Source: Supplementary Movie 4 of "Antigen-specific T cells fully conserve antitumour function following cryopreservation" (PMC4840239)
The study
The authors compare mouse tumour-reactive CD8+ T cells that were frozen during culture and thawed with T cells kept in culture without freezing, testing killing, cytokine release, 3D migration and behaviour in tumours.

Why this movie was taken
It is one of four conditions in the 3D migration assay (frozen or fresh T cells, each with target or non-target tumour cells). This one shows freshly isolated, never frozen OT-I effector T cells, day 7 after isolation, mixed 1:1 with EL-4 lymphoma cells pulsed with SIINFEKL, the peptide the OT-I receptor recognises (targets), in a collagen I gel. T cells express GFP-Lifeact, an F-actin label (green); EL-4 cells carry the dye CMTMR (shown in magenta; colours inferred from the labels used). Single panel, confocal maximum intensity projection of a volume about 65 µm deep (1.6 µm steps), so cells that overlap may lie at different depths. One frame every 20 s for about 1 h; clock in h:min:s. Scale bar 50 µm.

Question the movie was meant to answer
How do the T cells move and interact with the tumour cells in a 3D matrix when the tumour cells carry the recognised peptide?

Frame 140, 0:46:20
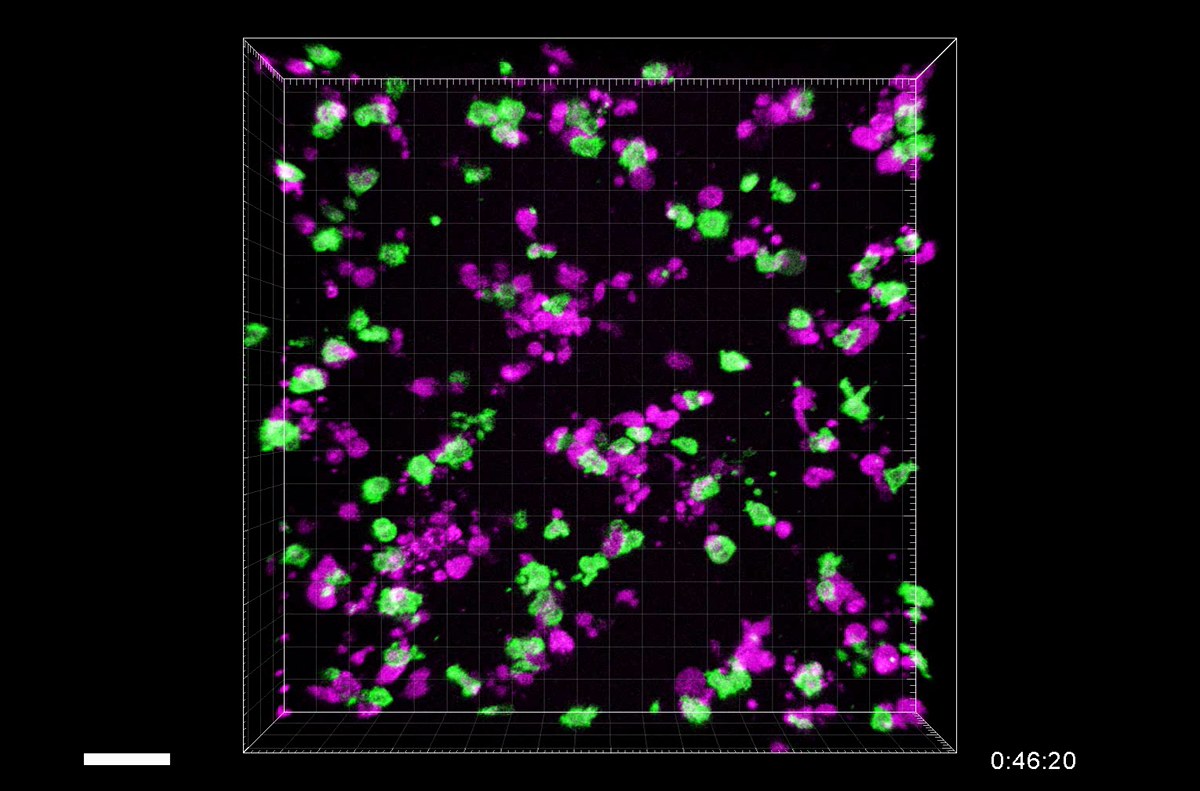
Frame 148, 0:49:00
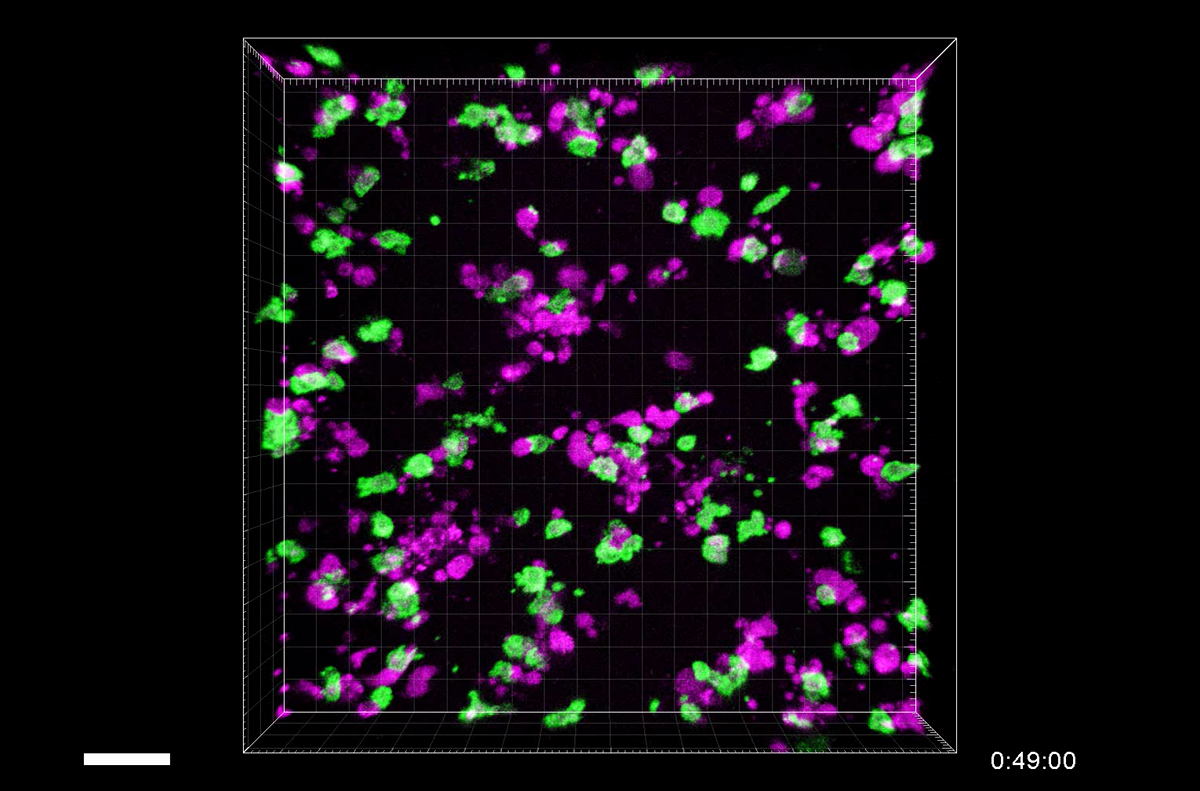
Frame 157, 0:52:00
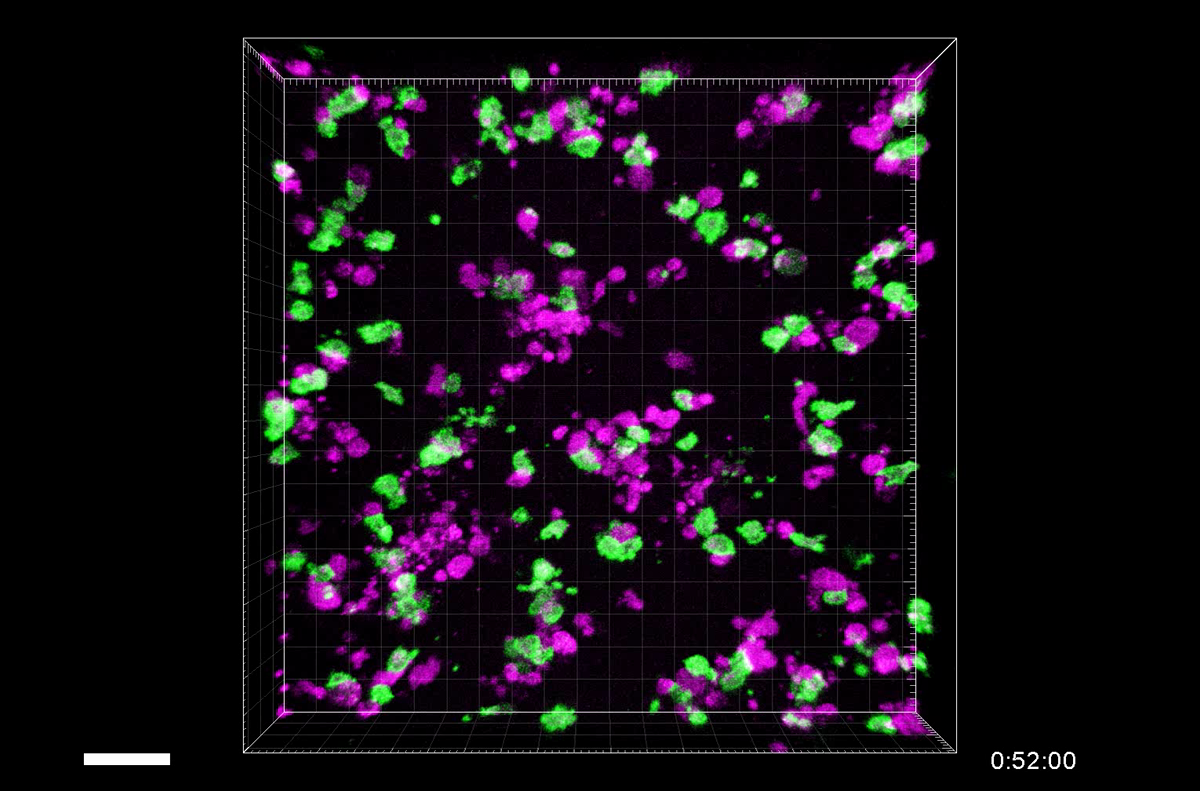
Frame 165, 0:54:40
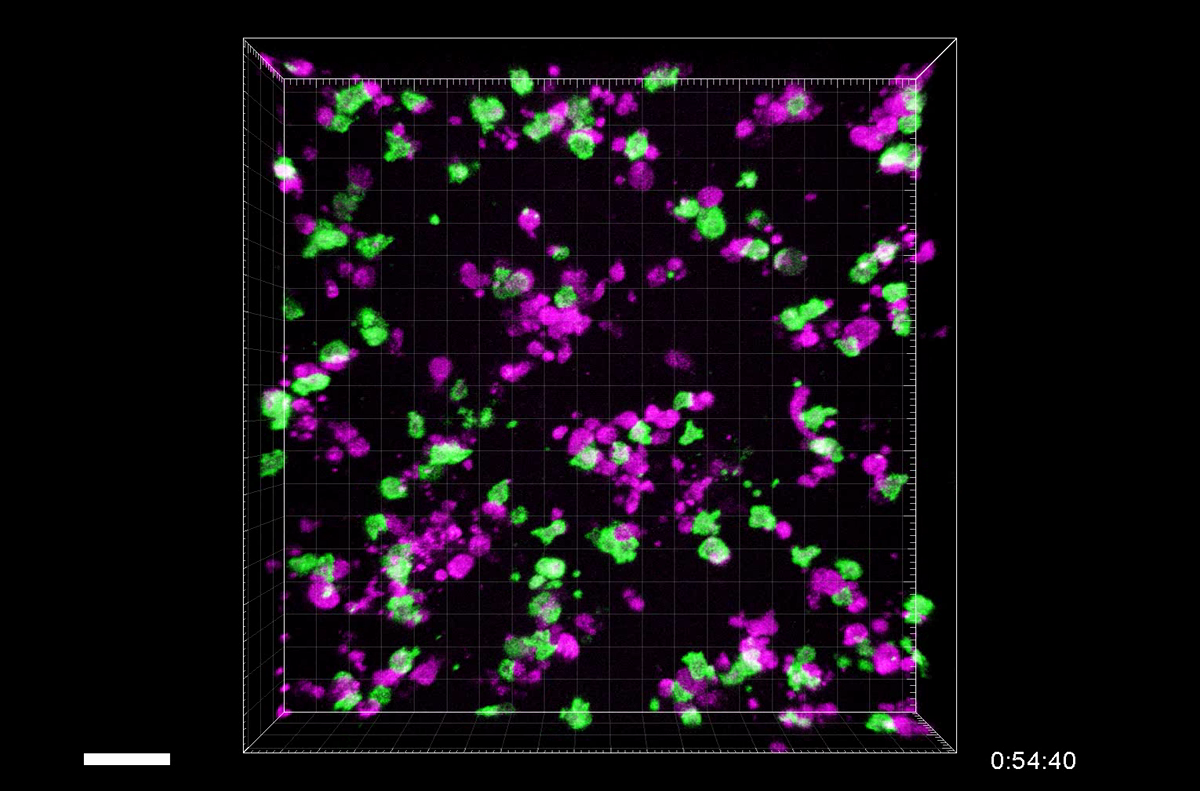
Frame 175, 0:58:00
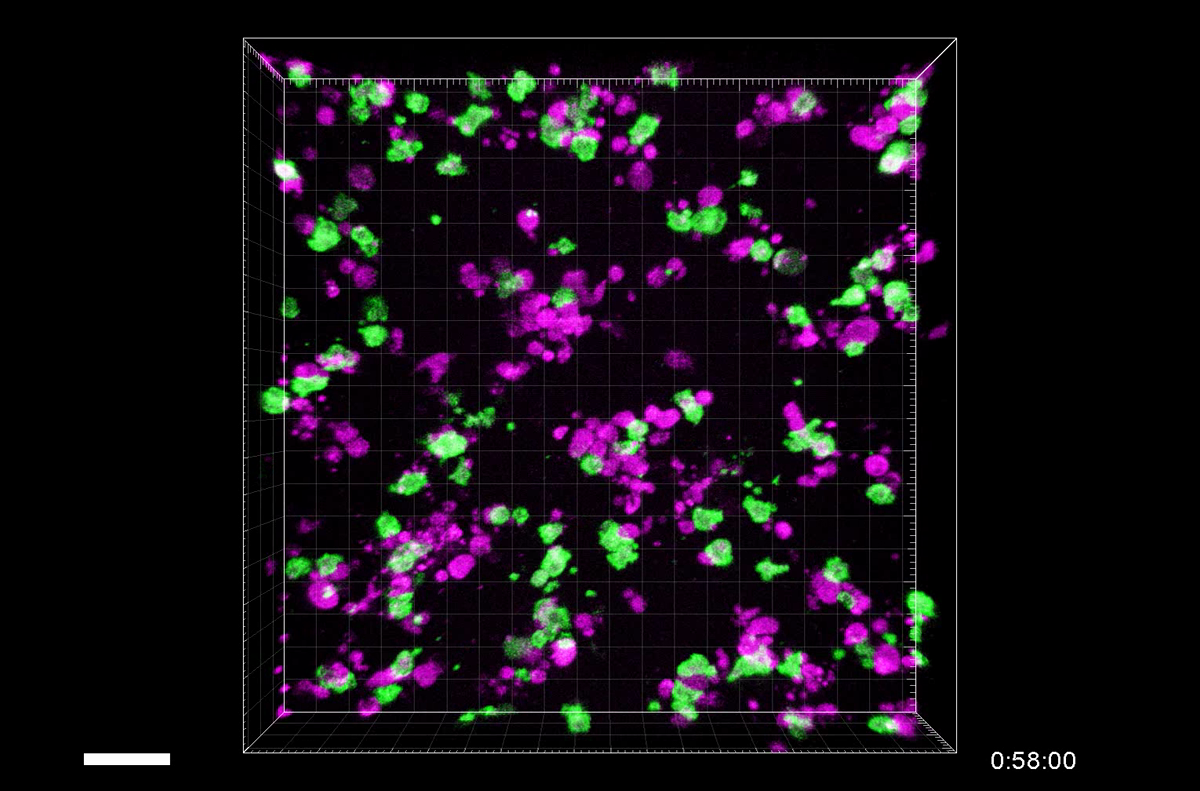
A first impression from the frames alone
A whole EL-4 cell leaves its cluster and travels ahead of one polarised T cell. Seen: an EL-4 cell parts from the central cluster with a T cell on its inner side. It swings around that T cell, then leads it about 22 µm (notes 13-15) while the T cell tapers to a thin rear. Known: peptide recognition usually arrests an effector T cell. Inference: the T cell kept a crawling polarity while attached and pushed its target, so adhesion and arrest may be separable. If common, T cells could redistribute live targets in a gel or tumour. Towing by a motile EL-4 cell is the main alternative.

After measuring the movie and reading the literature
Killer T cell travels with tumour cell ahead
In one pair in one movie, a killer T cell and a whole tumour cell moved together about 48 micrometres through a collagen gel in under eight minutes with the tumour cell in front, but whether the T cell pushed it, was towed by it, or followed it was not tested.

What could not be tested comes first: a projection shows neither force, depth nor recognition, and the one motion test I had leaned towards towing. The finding is one pair in one of four movies.

A round EL-4 cell appears at the edge of the central cluster at frames 137-138 with a T cell on its inner side, and both are clear of it by 143-144. It may have come from the cluster or from another depth. From frame 144 to 167 the EL-4 moves 48 µm net and the T cell 46 µm at about 8 µm/min, with centres 9-12 µm apart. The EL-4 is in front in 23 of 23 frames, through turns. Drift and repeated frames are excluded. The first reader's observation stands, with more than twice the distance.

The cause is open. For pushing: the T cell has a thin rear like a crawling cell; the EL-4 is compact (solidity 0.96 against medians of 0.87-0.91 for lone movers in this movie and Movies 1 and 2); lone EL-4 objects here move a median of 0.55 µm and at most 14.6 µm in four minutes, while this one moved 32 µm.

Against: T-cell velocity follows the EL-4's by a minute and points at it. Lone T cells show a similar front-to-rear lag, but only 4 of 38 as strongly. The second fastest EL-4 here left its T cell behind. In Movie 2, also with peptide, lone EL-4 cells move more than contacted ones, and some crawl over 20 µm. Movie 3's single lone mover was almost as compact. Movie 1, without peptide, also has green behind more often than ahead (27:10), so that bias is no proof of recognition. I put pushing at about 50%, towing 27%, both crawling 18%.

The late loss of EL-4 dye may be lysis or exit from the imaged depth.

Among top-ranked fast EL-4 cells viewed in the other movies, 0 of 3 movies gave a clear equal.

The paper plots T-cell tracks only; Fig. 2 has fast T cells on targets but no pairs. Fig. 1 and the supplementary figures were not opened. The nearest opened paper mentions NK cells dragging targets, data not shown (PMC3945532); another shows motile targets tethered to arrested killer T cells in collagen (PMC3923750). What is left as new is a single T cell-EL-4 pair moving with the target in front. The original z-stack is the next test.

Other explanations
(a) Motile EL-4 tows the T cell, about 27%. For: lag and axis data, EL-4 self-motility in this movie and up to 21-28 µm in 4 min in Movie 2, literature tethers. Against: compact EL-4, well polarised T cell. (b) Both crawl, T cell pursuing a motile EL-4, about 18%. For: not separable in projection. Against: steady 9-12 µm separation through turns. (c) Different depths, no attachment, or other, about 5%. Against: matched turns over 23 frames; z cannot be read. (d) Drift, repeated frames and identity error during 144-167: not supported. (e) Late dye loss: lysis or exit in z, undecided; green falls less than magenta, which does not exclude exit of the EL-4 alone.

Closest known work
Nearest: PMC3945532 (opened): activated human NK cells occasionally 'dragged target cells along' after conjugation (data not shown), some moving fast while conjugated. Same: killer lymphocyte relocates an attached target. Differs: NK cells, microwells, 293T targets, no peptide, target not stated to be in front. PMC3923750 (opened): in 3D collagen, peptide-pulsed or HIV-infected CD4 targets crawl from arrested CTL while tethered. Same: 3D collagen, attached motion; supports towing or target motility. Differs: CTL arrested. PMC4011687 (opened): CTL attached to SIINFEKL keratinocytes move, but little. PMC8410835 (opened): no match for drag, push or pull. PMC5775504 (abstract only): durable motile kinapse contacts. PMC1088047 and PMC2268880 could not be opened. Left as new: one CTL-EL-4 pair in collagen travelling with the target in front; not found in the papers opened.

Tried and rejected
Lead-lag as proof of the driver: not decisive, and leaning to towing. Green-behind counts as proof of pushing: biased by occlusion; 14:0, 27:10, 10:6 and 0:1 across the main movie and Movies 1, 2, 3. Contact as a cause of EL-4 motion: contacted move more than lone here (2.15 against 0.55 µm) but less in Movie 2. Several automatic fast-EL-4 hits were fragments, edge slivers or covered cells. Dye loss as a kill: not accepted. Movie 1 as a duplicate of the main movie: rejected, different fields.

